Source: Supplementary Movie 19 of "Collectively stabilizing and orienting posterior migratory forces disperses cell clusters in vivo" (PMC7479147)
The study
The authors use two-photon live imaging of Drosophila embryos to study how primordial germ cells (PGCs), which sit as a cluster inside a pocket of endoderm, behave towards one another and move, and what part contractility, guidance and cell-cell adhesion play.

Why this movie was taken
It is part of a test of increased adhesion. Neuroglian, a calcium-independent adhesion molecule, was overexpressed in PGCs as a fusion to the green fluorescent protein mClover2. Left panel ("Control"): control PGC cluster, grey. Middle ("NRG OE"): cluster overexpressing Neuroglian-mClover2, grey. Right, unlabelled: green, most likely Neuroglian-mClover2 in the same embryo as the middle panel. The grey marker is probably lifeact-tdTomato (F-actin in PGCs), but the material available does not confirm this for this movie. The printed clock runs from 0 to 40 min over 21 frames (about 2 min apart); imaging follows the onset of the endoderm's epithelial-to-mesenchymal transition. No scale bar is visible.

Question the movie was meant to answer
Does overexpressing Neuroglian change how PGCs in a cluster behave over this period, compared with control?

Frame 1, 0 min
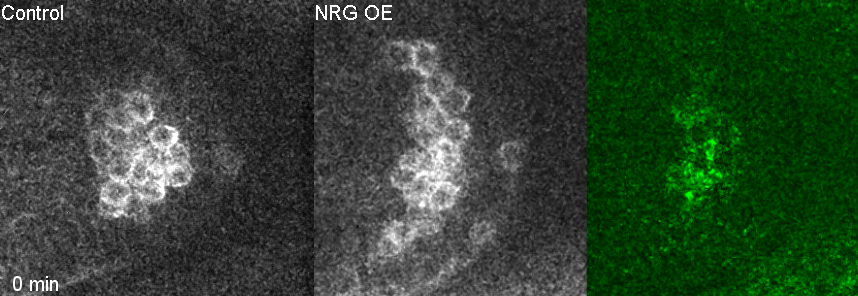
Drosophila primordial germ cells are carried into the embryo during gastrulation as a cluster inside a pocket of midgut endoderm. In other work, remodelling of the endoderm opens a way through this wall, while the receptor Tre1 regulates germ-cell E-cadherin and lets the cluster form a radial arrangement of polarised cells, which detach and cross one by one (PMC13273321). Neuroglian, the fly L1-type adhesion molecule, binds to itself on neighbouring cells without calcium or cadherin. Overexpressing it therefore asks whether extra cell-cell adhesion can hold the germ cells together when they would normally part.

At the start, the control cells are still one compact group: a dozen or so rounded cells pressed together, each outlined by a cortical signal consistent with F-actin, with only a faint object, possibly an out-of-focus cell, beyond them. The rounded outlines show no clear leading protrusion, so active crawling is not yet evident. The Neuroglian-overexpressing cells form a longer, curved chain of touching cells, and at least two cells already lie apart, so extra adhesion has not produced a tighter cluster at this moment; pocket shape or focal plane could explain the elongation. The presumed Neuroglian-mClover2 is patchy and strongest in the crowded core, perhaps at cell contacts, while the separated cells show little above background, which could mean low expression or poor detection.

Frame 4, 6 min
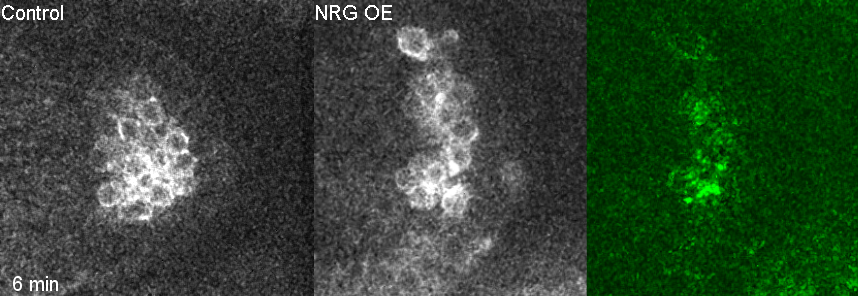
The Neuroglian-overexpressing group is remodelling, and extra adhesion has not locked its cells in place. At the end of the chain farthest from the densest core, a pair of cells draws out into an elongated shape by 4 min. By 6 min one has rounded up with a strong cortical signal, its partner looks small and dim, and a gap separates them from the main group. Cortical contraction as contacts give way could explain this, but so could cells leaving the focal plane, which probably also accounts for the fading of the tail cells and outlying cells.

In the core, the cells stay attached while clefts deepen between them, leaving one cell as a distinct lobe. Presumed Neuroglian remains patchy and is brightest there, plausibly at contacts, yet a faint signal now also appears around the parted pair, so expression alone may not prevent separation.

The control cells shift slightly against one another but remain a compact cluster, with no clear departure, so the expected dispersal has not begun in this plane.

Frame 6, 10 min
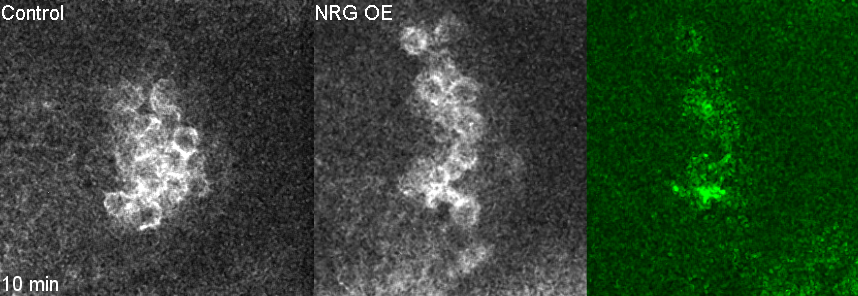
The control cells are starting to loosen at the cluster's edge while the core stays packed. At the end farthest from the dense core, two cells become distinct with a notch between them by 10 min, and rounded cells along the flanks bulge outward. This could be early loss of cell-cell contact, although a shift in focal plane could also expose these outlines. No control cell has clearly left, and a bright cortical arc on one outer cell is not enough to show polarised crawling.

The Neuroglian-overexpressing cells remain linked in a chain. The lobed core cell still holds on by a narrow, strongly labelled contact region, so the cleft has not become a separation. Presumed Neuroglian is brightest where these core cells converge, with a second patch among the mid-chain cells, consistent with enrichment at contacts that help hold them together. The outlying pair stays close together and its partner looks larger again, so its earlier shrinkage was probably focal rather than contractile.

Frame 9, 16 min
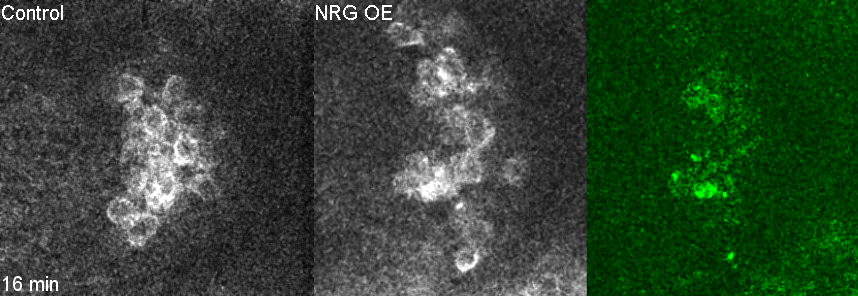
The Neuroglian-overexpressing cells are breaking from one chain into smaller clumps, so the extra adhesion is not holding the whole cluster together. The lobed cell loses its broad contact with the core by 12-14 min, and by 16 min it is only a dim profile with a bright speck between it and the core. The speck could be a stretched tail or membrane remnant, though the fading suggests some movement out of focus. Farther along the chain, a gap opens by 16 min between a rounded clump and the mid-chain cells, which draw out but still touch the core. Presumed Neuroglian stays concentrated in the two clumps, fitting retained contacts there. The outermost cell beyond the core gains a cortical crescent on its far side, perhaps polarised contractility or a front, and a bright, compact Neuroglian spot appears on its flank at 16 min. At least one separated cell therefore does carry the protein, so detachment need not mean that expression was missing.

The control cells continue to loosen gradually: the two edge cells part across a deeper notch and a pair bulges at the opposite end, but all remain attached.

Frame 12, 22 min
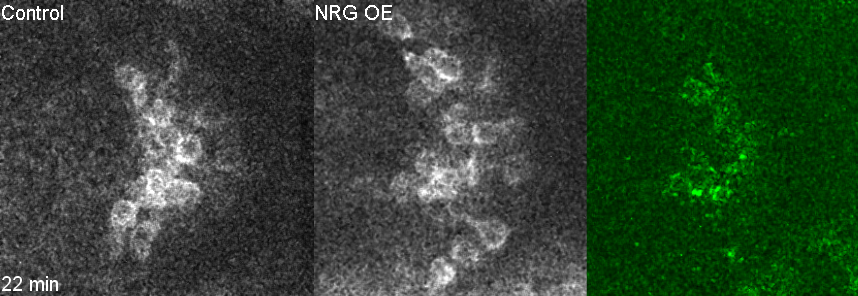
The control cluster is now opening up. Between 18 and 22 min, the compact mass narrows into a curved, irregular chain. A cell at one end hangs on by a thin bridge of smaller profiles. At the other end, the outer cell of the pair swings away from the core, while its partner loosens at 20 min but is linked to the core again at 22 min, with the two cells still touching. Weakening contacts combined with cell movement would explain this, although flank cells also dim, so some thinning may be loss from the focal plane.

The Neuroglian-overexpressing cells keep local contacts while the gaps between clumps persist. Straight, strongly labelled interfaces appear within the far clump and the mid-chain group, consistent with cells held face to face. A mid-chain cell draws out to a point by 20 min, probably a protrusion or a stretched cell. Beyond the core, three outlying cells are visible by 22 min, one with a thin process toward the core, which makes a stretched tail more plausible; control cells elsewhere in this study also part with bright tails, so a tail alone is not an effect of extra adhesion. Presumed Neuroglian becomes more punctate along the chain and dims only slightly, while a spot stays on the flank of one outlier from 18 to 22 min.

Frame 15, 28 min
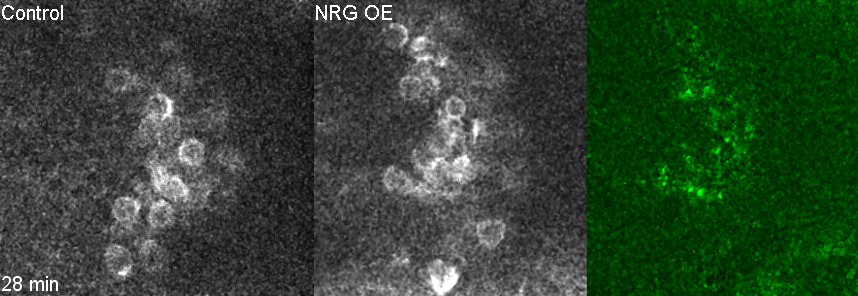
The control germ cells are now separating into individuals. The pair at one end parts by 24 min while the rest remain mostly joined, but by 26-28 min round, complete outlines stand apart with dark gaps between them, and only a small group still touches in the middle. This fits loss of cell-cell contact together with movement apart, although dim neighbours show that some cells lie out of focus. Cortical crescents appear on different sides of different cells: the flank cell's crescent evens out by 28 min as another strengthens on an upper cell. This suggests shifting cortical contractility, without yet showing a shared direction of crawling.

The Neuroglian-overexpressing cells are no more intact overall. Mid-chain and core cells still form a crowded, continuous group, but the far clump and the outliers stand apart from it. The mid-chain cell that had been drawn to a point is reduced by 24-28 min to a compact, bright body at the chain's flank, about half a cell wide; it may be a contracted or out-of-focus cell, or a remnant like the tails wild-type germ cells shed elsewhere in this study. Presumed Neuroglian persists as puncta along the core's outer rim and faintly outlines a cell of the far clump, so it is not confined to contacts. Among the outliers, one loses its thin process, the middle one fades from view together with its Neuroglian spot by 26-28 min, and the farthest becomes a bright wedge by 28 min, perhaps by contracting or protruding.

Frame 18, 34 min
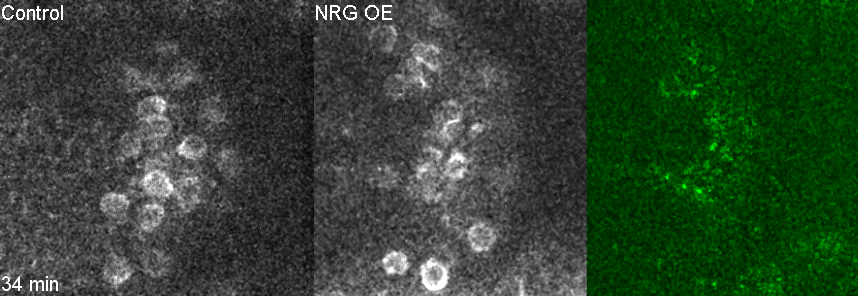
The Neuroglian-overexpressing germ cells stay in small adherent groups, with isolated cells beyond them. In the far clump, cells pack face to face across bright, straight interfaces, and from 32 min another such interface joins two mid-chain cells, consistent with retained contacts. Presumed Neuroglian is weak on the far clump's F-actin-rich interfaces and instead outlines a dimmer cell beside them, so these contacts cannot simply be credited to extra Neuroglian. Between the mid-chain cells and the core, the connection thins from 30 min to a narrow, dim gap at 32-34 min, never as dark as the one isolating the far clump, so the two groups may or may not have parted. The bright body on the mid-chain's flank shrinks but persists, and the dimming flank cell of the core has probably left focus.

The outliers round up rather than crawl: the wedge becomes a smooth cortical ring by 30 min, and its angular neighbour becomes circular. Relaxation of a protrusion or even cortical tension could explain this. A further outlier appears, growing from a bright patch at 30 min to a ring by 34 min, which suggests that it rose into focus. None shows clear Neuroglian signal, while weaker puncta persist along the chain and core edge.

Control cells change little in spacing. Several stand apart, but a central column still touches, so separation is incomplete. Two of the lower cells shift together by about half a cell diameter, and cortical crescents keep shifting without a lasting front.

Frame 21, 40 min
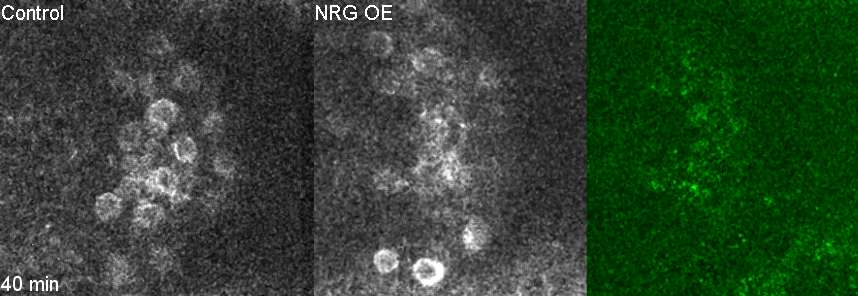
The Neuroglian-overexpressing germ cells stay in loosely connected groups. The dim gap between the mid-chain cells and the core is bridged again by faint, crowded profiles at 36 min, narrows once more at 38 min and is filled at 40 min, so no lasting split has occurred there; cells shifting through the focal plane could explain both its opening and its filling. The straight interface between the mid-chain cells is lost by 36 min and the far clump's by 40 min, so those contacts may be remodelling or tilting out of view. Presumed Neuroglian still outlines one far-clump cell at 36-38 min, fitting membrane localisation, and fades by 40 min, while puncta persist along the chain and core. Two outliers remain round with strong cortices; they shift by no more than about half a cell diameter, and in the same direction, so tissue drift is likelier than independent crawling. The third blurs, then brightens on one side, too briefly to establish polarity.

The control cells do not disperse further. Several change between round and oval, and the lower group crowds together again. By 40 min both clusters are partly dispersed, with some cells still touching in each: this plane shows neither retention of the whole cluster by extra Neuroglian nor a decisive difference from control.

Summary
Drosophila germ cells enter the embryo as a cluster and separate around the time the endoderm pocket loosens. Parting needs contacts to yield, either because adhesion falls or because motile cells pull them apart; the movie measures neither adhesion strength nor force.

The control cells begin as a compact group (0 min). Edge cells become distinct by 10 min, and the mass opens into an irregular chain by 22 min, with one end cell held by a thin bridge. Several cells stand apart at 28 min, but a partly crowded group remains at 40 min.

The Neuroglian-overexpressing cells begin as an elongated chain with cells already outside it. They split into clumps by 16-22 min while keeping close contacts inside them. Core and mid-chain cells remain crowded at 28 min, are divided only by a dim, passing gap at 32-34 min, and are joined as faint profiles at 40 min, when two outlying cells are round with strong cortices. Presumed Neuroglian is concentrated in crowded regions early, then becomes punctate and weak.

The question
The movie answers partly: extra Neuroglian does not keep the germ cells in one cluster. In this plane the largest connected group holds about 90% of the control signal until 24 min and roughly 40-80% from 28 min. In the overexpressing cluster it is already down to about 60% at 16 min and stays between about a third and two thirds, so break-up is no later than in control. A real block would be recognisable: in another movie of this study, a Tre1-mutant cluster keeps about 80% or more of its signal in one group to 46 min, while its wild type falls to about half or less. Germ cells overexpressing E-cadherin also separate in a companion movie. Crowding inside the overexpressing clumps could still reflect some longer-lived contacts, but control cells keep local contacts too. The clusters differ in shape at 0 min, cells drift through focus, and only one example of each is shown. Detachment rates, three-dimensional tracking and more embryos are needed.

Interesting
First, parting cells can stay linked by thin connections: the control bridge and the process from an overexpressing outlier, both at 22 min. A compact bright body left beside the mid-chain from 24 to 34 min could be a shed remnant. Wild-type germ cells in this study also part with F-actin-bright tails, retained or shed, so extra Neuroglian seems to leave this way of parting possible. Confidence is moderate; cutting the links with a laser and measuring recoil, alongside a myosin reporter, would test whether pulling breaks them.

Second, presumed Neuroglian changes from contact-rich patches (0-10 min) to puncta (22-28 min). The core loses more than half its signal by 40 min while the rest of the chain changes little until about 34 min, so uniform bleaching is not the whole cause; contact remodelling, endocytosis or loss of focus could be. One detached cell carries a bright spot on its flank from 16 to 24 min, so detached cells are not all without the protein. Confidence is low; membrane and endosome markers with per-cell quantification would help.

Third, two isolated overexpressing cells end round, with bright cortices, moving about half a cell diameter in the same direction. Losing neighbours might leave them with even cortical tension and no stable front. Confidence is low; myosin imaging and three-dimensional tracking of isolated cells in both genotypes would test it.

